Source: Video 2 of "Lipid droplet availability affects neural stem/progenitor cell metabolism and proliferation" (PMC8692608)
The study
The authors ask what lipid droplets, the organelles that store neutral lipids, do in adult mouse neural stem/progenitor cells. Cells from the subventricular zone are cultured and filmed while proliferating, entering quiescence or differentiating.

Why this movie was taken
To follow droplets in living cells. The cells stably overexpress GFP fused to PLIN2, a lipid droplet coat protein, so green marks PLIN2 on droplets. One panel, green fluorescence only; no printed clock or scale bar. Which recording this is remains unsure. The label Movie 2 points to the Figure 4 experiment: proliferation medium, one image every 7 min for up to 72 h, with dividing cells and their daughters followed. The frame count (about 218) fits Movie 1 better: quiescence medium (BMP4 added, EGF removed), one image every 20 min for 72 h, starting after the medium change. Microscope objective 20x or 40x, at 37 °C.

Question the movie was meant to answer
How do the number, size and distribution of PLIN2-GFP droplets, and the cells carrying them, behave over time, including at any divisions?

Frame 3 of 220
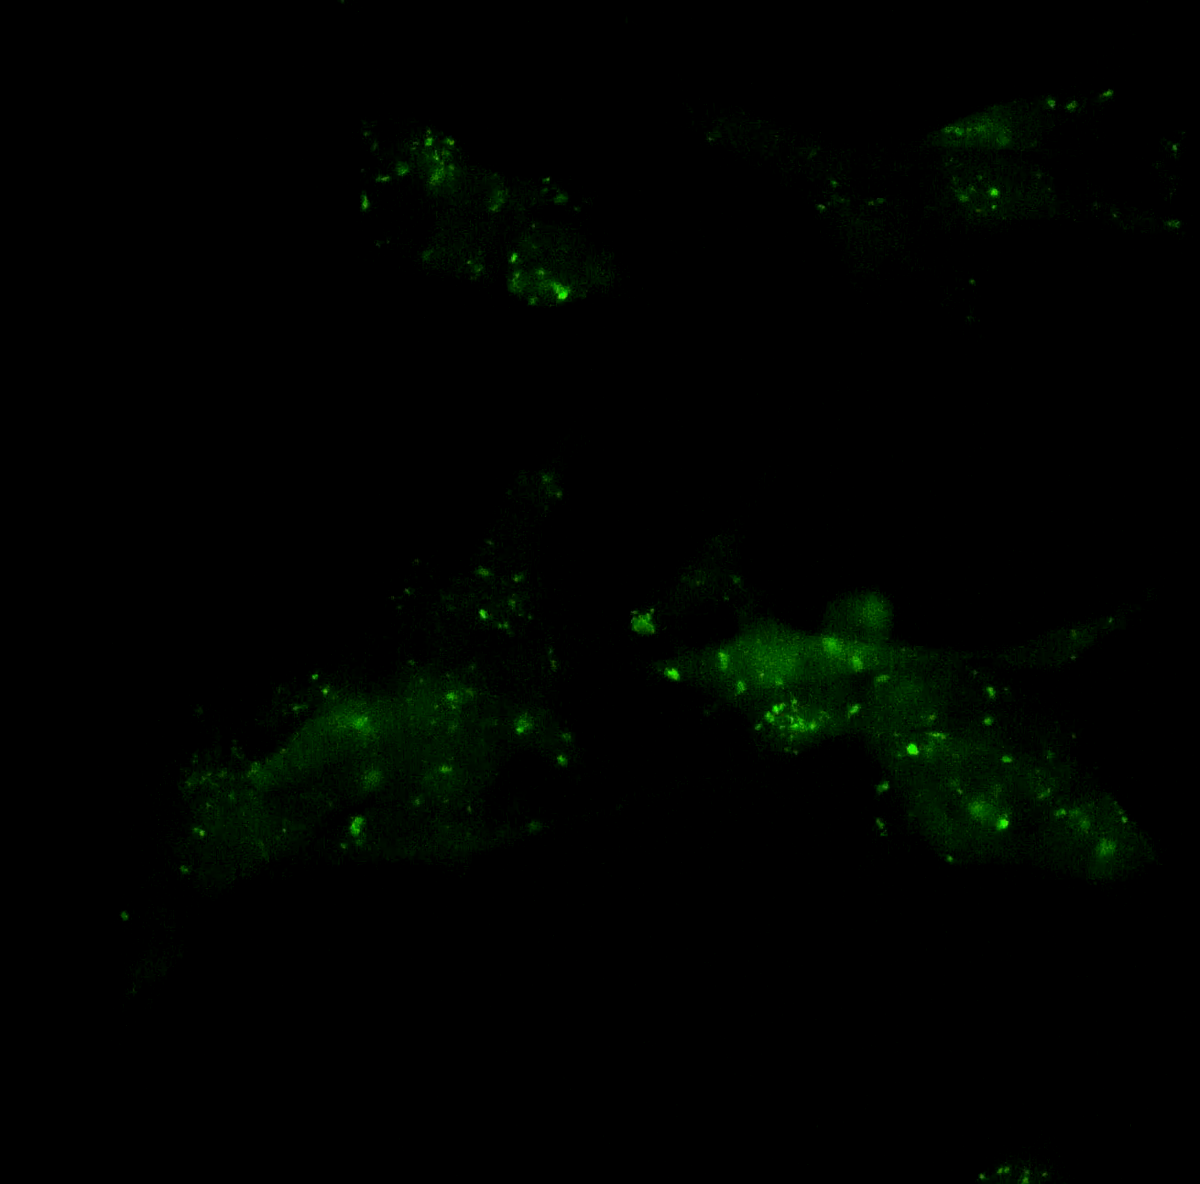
These are neural stem/progenitor cells from the adult mouse subventricular zone, which store fatty acids and sterols as neutral lipid in droplets. Each droplet is an oily core under a phospholipid monolayer carrying coat proteins such as PLIN2. In other cell types, PLIN2 restrains lipase access, so droplets grow when lipid synthesis or uptake exceeds breakdown and shrink when fatty acids are released for oxidation or membrane building; PLIN2 without a droplet is largely degraded. The companion movie carries the title of the 7-min division experiment, so this recording is most likely the other one: 20-min images over 72 h after BMP4 replaced EGF. The question is then how the store changes as cells are pushed toward quiescence, and whether any still divide. GFP-PLIN2 reports coated droplets rather than lipid content itself, and its overexpression may stabilise them.

At the start, the cells already hold droplets, but unequally. Most lie in small contacting groups, some extending thin processes with droplets along them. One cell in the central cluster packs many small droplets into a tight patch, probably beside its nucleus, while neighbours carry a few scattered, larger spots that could be single droplets or unresolved clusters. The haze filling some cell bodies is probably PLIN2 off droplets, plus out-of-focus signal, and its variation suggests uneven reporter expression. A rounded cell bulges from this cluster; it may be preparing to divide or be loosely attached, but no division is visible yet.

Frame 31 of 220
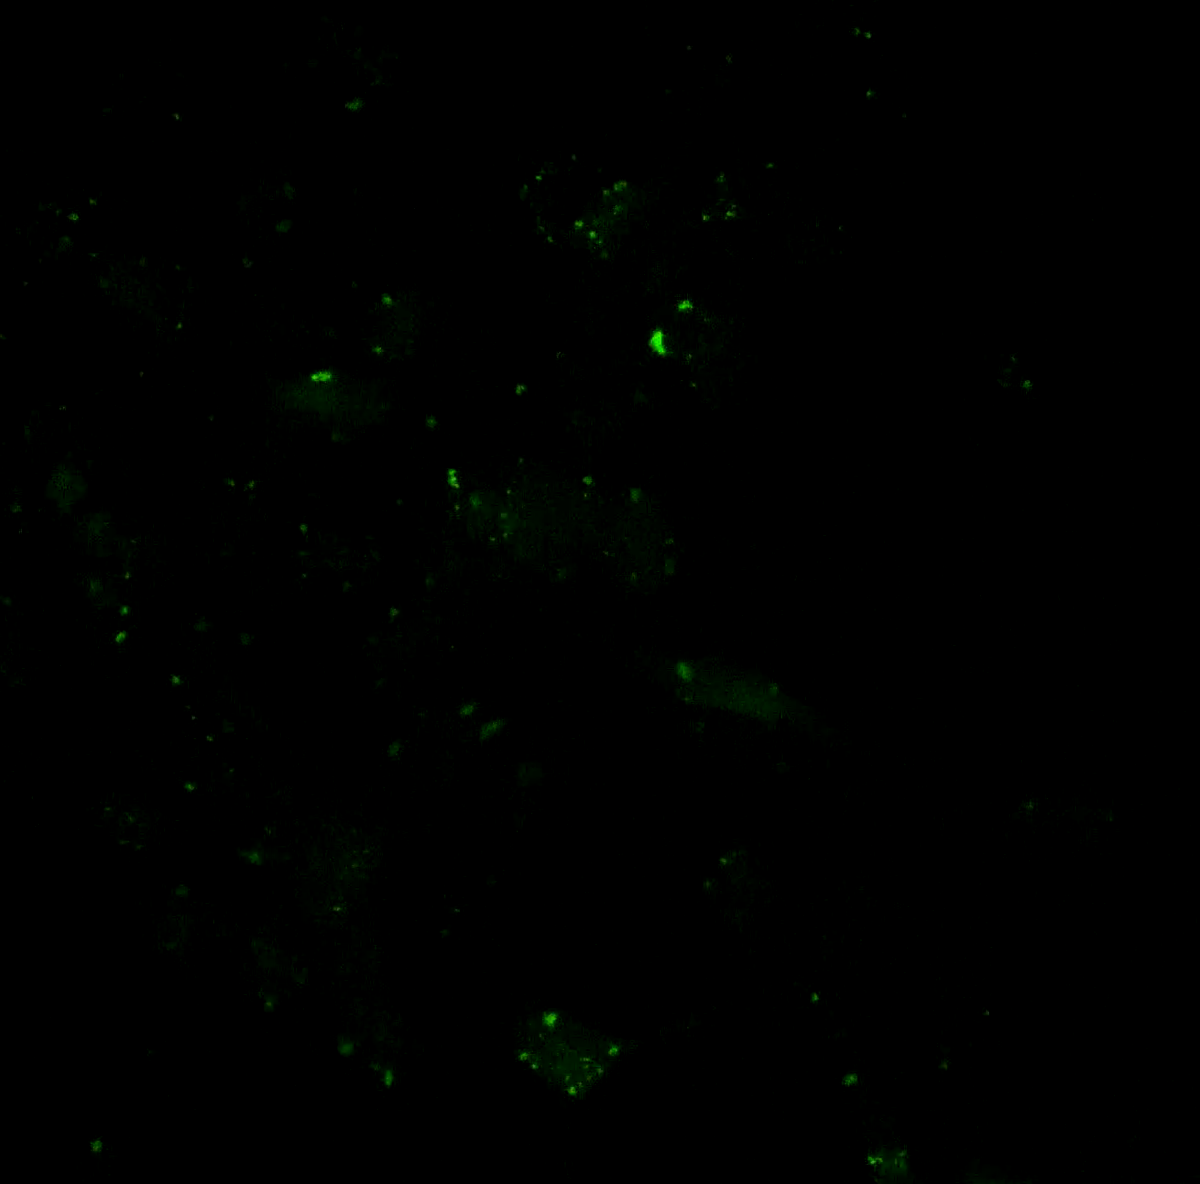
The progenitors have left their compact groups and spread across the field, and one of them has probably divided on the way, so the droplet store is now shared among many loosely spaced, mostly dim cells. They migrate quickly: the two central groups touch by about frame 5, are one mass by frames 6 to 7, then disperse, with droplets remaining inside the moving cells.

The probable division is in a hazy, elongated cell of the central mass. By frame 21 it has become a compact oval whose PLIN2 haze is about three times brighter, as expected when mitotic rounding thickens the cytoplasm; it starts to split at frame 22, and by frames 23 to 24 two dim bodies lie there, each with a bright droplet or small cluster. They then spread among neighbours, so their later identity is only probable.

Elsewhere the haze fades unevenly while discrete spots persist. Falling free PLIN2 with droplet-bound PLIN2 protected would fit, since unbound PLIN2 is degraded in other cells; flattening, bleaching or focus could also contribute, so this is not evidence of lipid loss. A few cells now carry large bright patches, probably clustered droplets, and others have spots around a dark centre, likely the nucleus.

The earlier tight patch of small droplets and the rounded cell cannot be followed through the reshuffling.

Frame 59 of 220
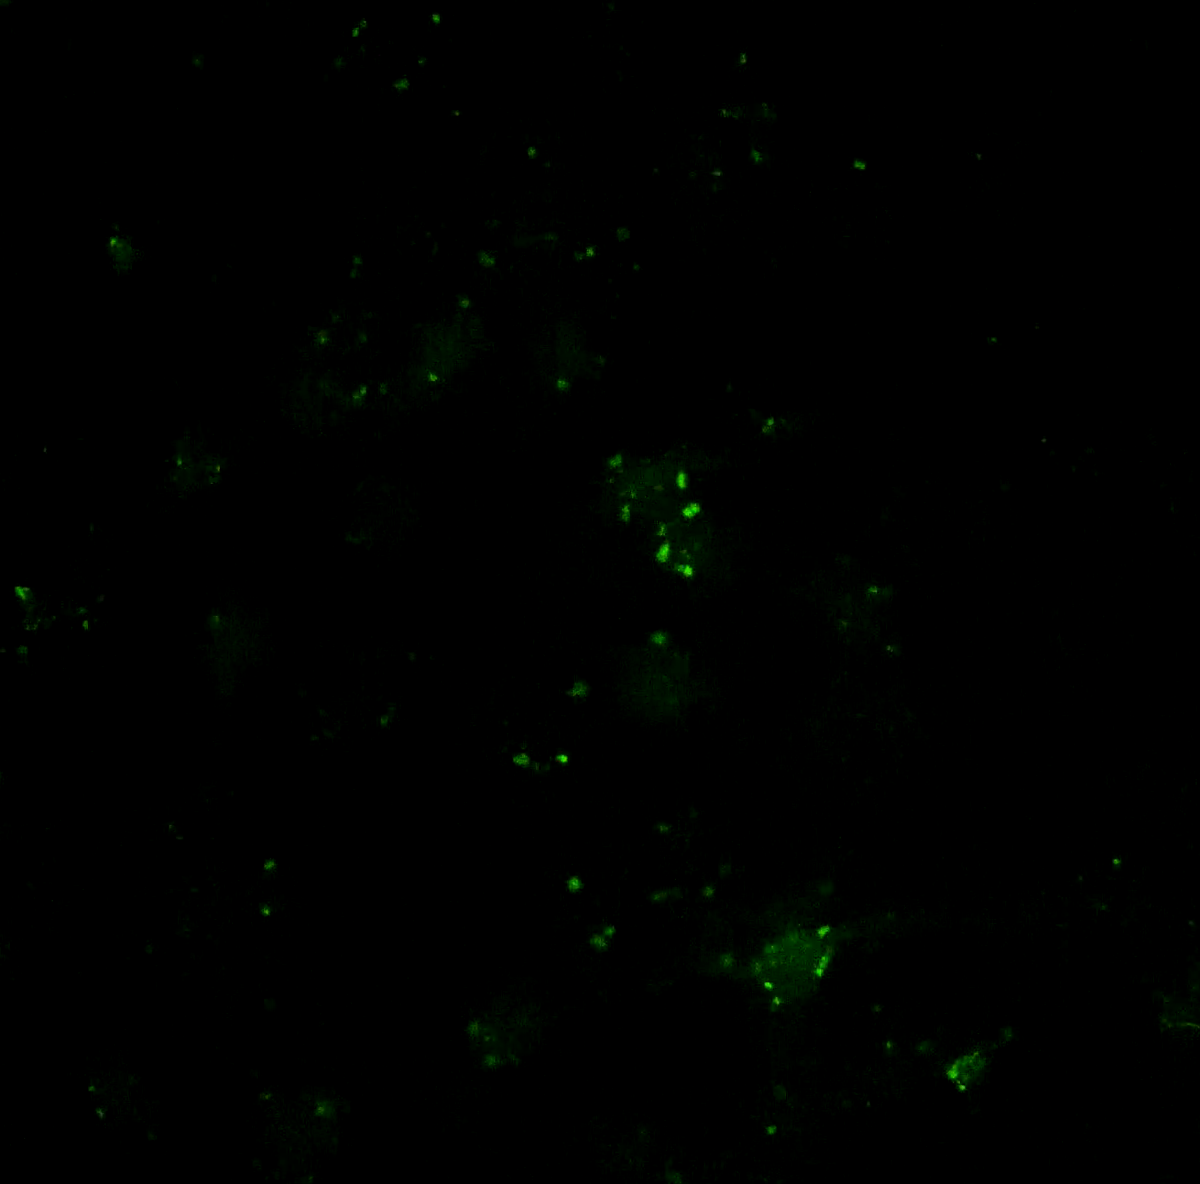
A droplet-poor progenitor divides here, while its neighbours rearrange stores that remain very unequal. The dim cell, with only a few small droplets at its margin, becomes a compact round body at frame 48, its PLIN2 haze about three times brighter. One frame later it has flattened into a broad dim body, by frames 50 to 54 it is two joined lobes, and by frame 59 two dim cells stand apart, each with one or a few droplets. The rapid brightening and dimming come from mitotic rounding and respreading, not from making or losing droplets, and even a small store reaches both daughters.

One cell, probably the carrier of the largest patch at the previous frame, first holds it as a single mass, then as a crescent, then as separate spots around a compact body. This supports the patch being clustered droplets that dispersed, probably along microtubules, as in other cells. It then meets another droplet-rich cell, so their current contact does not mean division.

The lower droplet-rich cell gathers droplets in a ring around a dark centre, probably its nucleus, then shows fewer bright spots and more cytoplasmic haze as it extends a process. PLIN2 release, droplet turnover or rounding out of focus could explain this. Nearby, a hazy cell shortens from an elongated shape yet keeps essentially one spot throughout, suggesting that reporter expression alone does not set droplet number.

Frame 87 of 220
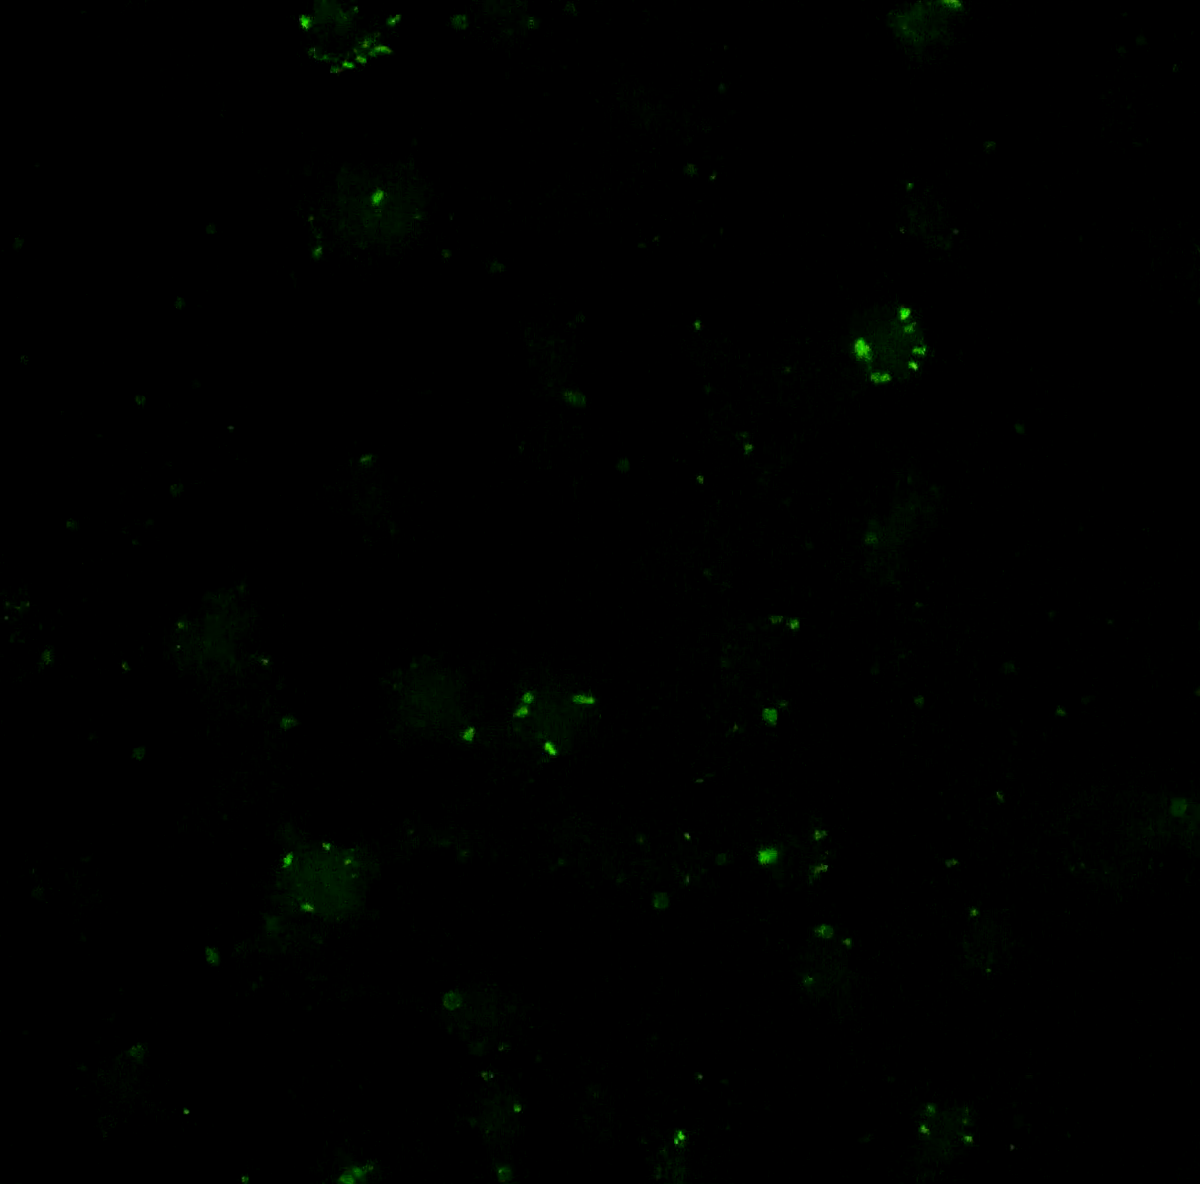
One of the two touching droplet-rich progenitors separates from the other by about frame 61 and then probably divides, passing droplets to both sides. This lower cell carries its droplets as a crescent, then a ring, and at frame 67 becomes a compact body filled with bright PLIN2 haze. At frame 68 the haze has dropped and the body is wide, with bright droplets toward opposite ends, and by frame 70 two dim bodies lie there, each with its own droplets. Mitotic rounding and quick respreading fit; drifting neighbours with loose droplets nearby make the exact shares uncertain.

The upper cell does not divide and can be followed to the current frame: its droplets shift from scattered spots to a crescent, then a one-sided patch, and now ring a dim centre, probably the nucleus. Repositioning and clustering explain this better than repeated loss and synthesis.

The lower hazy cell extends a long process by frame 68. Its body then advances along it and rounds up by frames 77 to 78 with droplets beside it, yet it remains one cell afterwards. This resembles the lead-process-then-body movement of other neural progenitors and shows that rounding during migration need not lead to division.

Another droplet-rich cell enters at the field edge, so field-wide droplet counts partly reflect cell traffic.

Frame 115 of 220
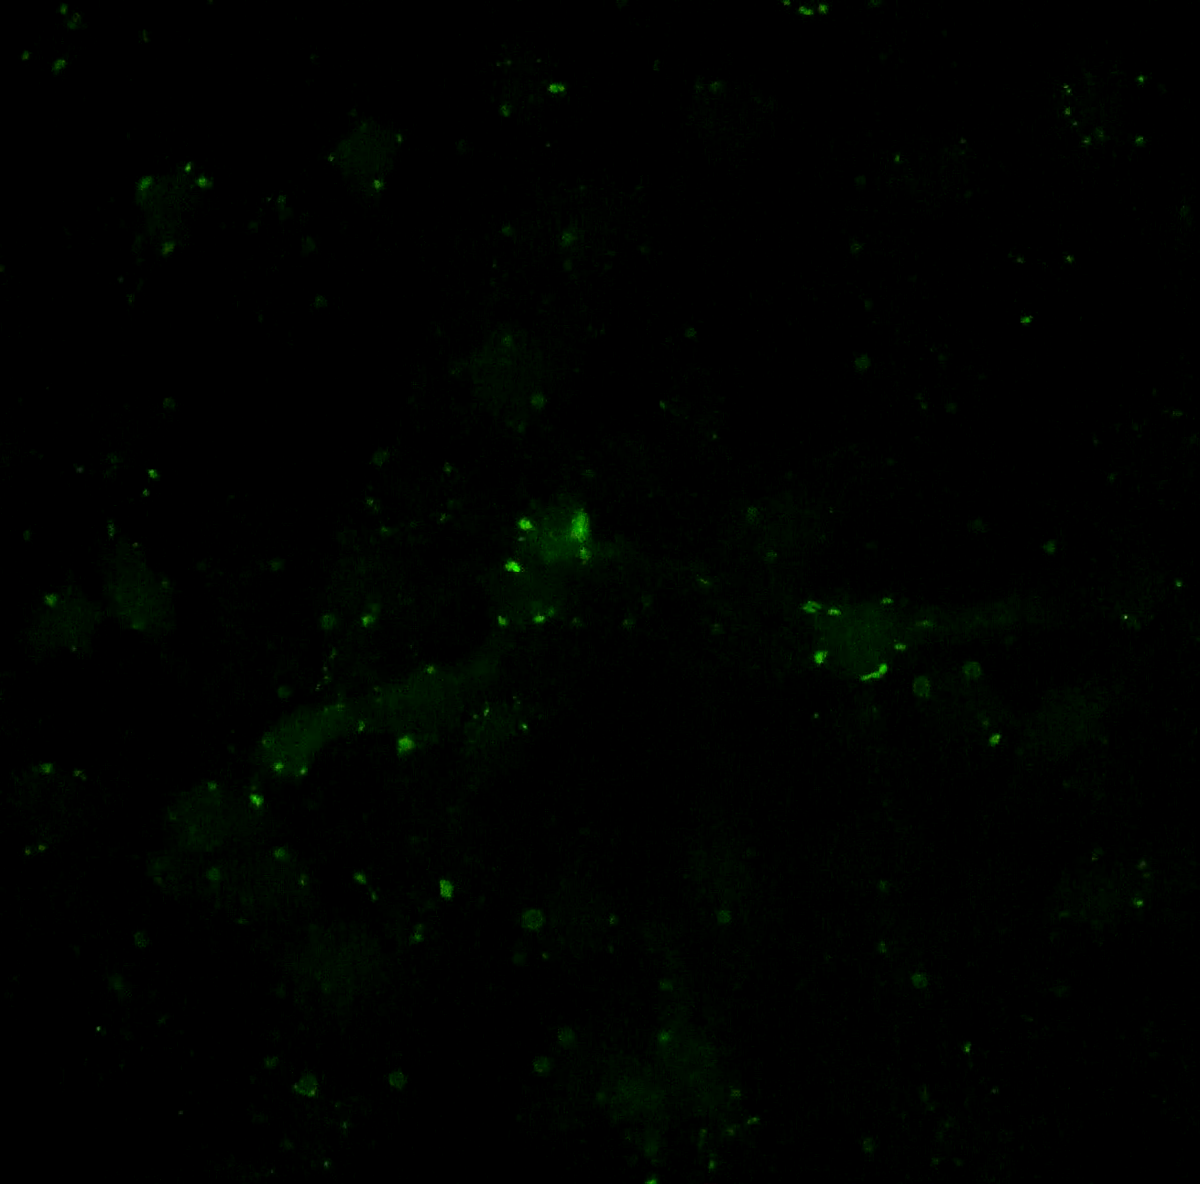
The progenitors here combine directed migration with a well-supported division. Near the field edge, a dim, elongated cell becomes a compact, much brighter body at frame 106, its PLIN2 haze nearly three times higher. It dims again from frame 107, lengthens into two lobes at frames 108 to 114, and by frame 115 two dim cells lie side by side with a gap between them. The sequence runs unbroken from one rounded cell to the pair, so a chance neighbour is unlikely. Mitotic rounding would concentrate the haze and respreading would dim it. Each daughter has a spot or two, consistent with both inheriting droplets. Low in the field, another dim cell rounds at frame 97 and becomes sausage-shaped at frame 98, but it then overlaps its neighbours, so it stays only a candidate.

The lower hazy cell now advances steadily behind a leading process, supporting the earlier reading. Its droplets stay mainly around the body, probably because the organelles travel with the nucleus.

The upper droplet-rich cell also travels, with droplets capped at its rear near frame 96. It then slows and rounds, and they form a ring before gathering on one side again. A second droplet carrier approaches it from elsewhere, so their contact is not division.

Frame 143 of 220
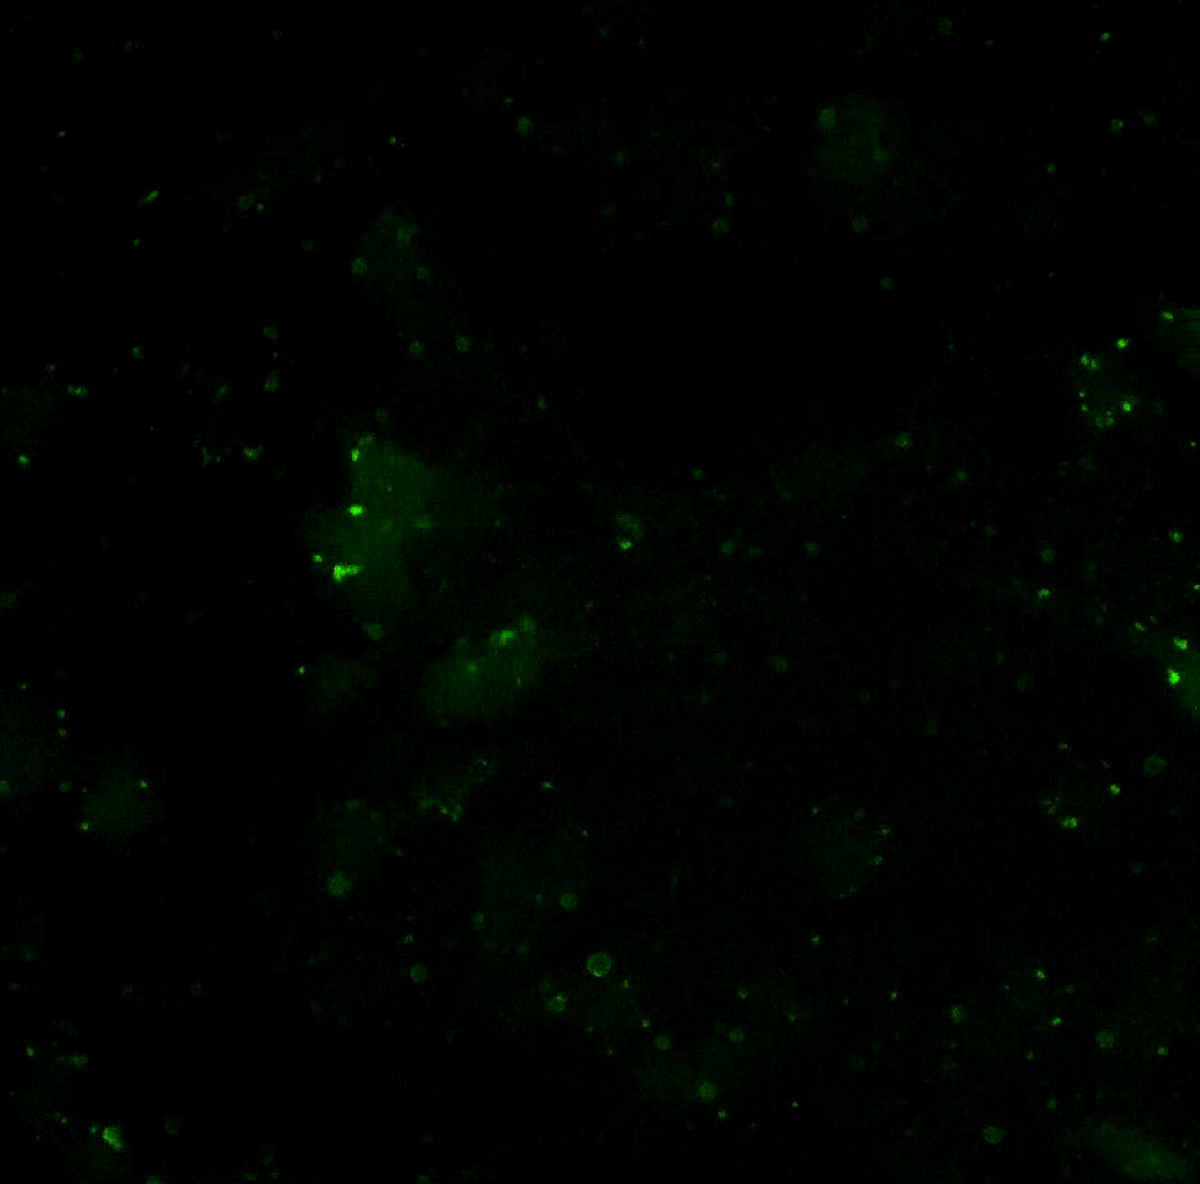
A hazy progenitor just below the upper droplet-rich cell enters mitosis near the end of this interval, while others keep migrating and reshaping their droplet clusters. The hazy cell settles as a broad single body by about frame 136, becomes a compact, round, roughly twice as bright body at frame 141, and by frames 142 to 143 is dim again and lengthening obliquely, with droplets along its upper margin. This is the rounding and respreading expected of a division, though two separate cells are not yet visible.

In the upper droplet-rich cell, separate spots draw into one compact mass by frame 124, which lies at the cell's edge at frame 134, stretches into a rod by 138, and is replaced by several spots along one side by 143. Clustering, probably along microtubules, followed by dispersal explains this more simply than droplet fusion, which would not readily reverse. The wide, two-lobed body there is not good evidence of division: a neighbour migrates down and joins it.

The second carrier passes beneath this cell and moves away quickly, while another advances along its leading process with droplets ringing its body, then stops near the field edge. The daughters of the edge division soon cannot be followed as a pair; only one is clearly traceable, probably because its sister slips over the nearby field edge.

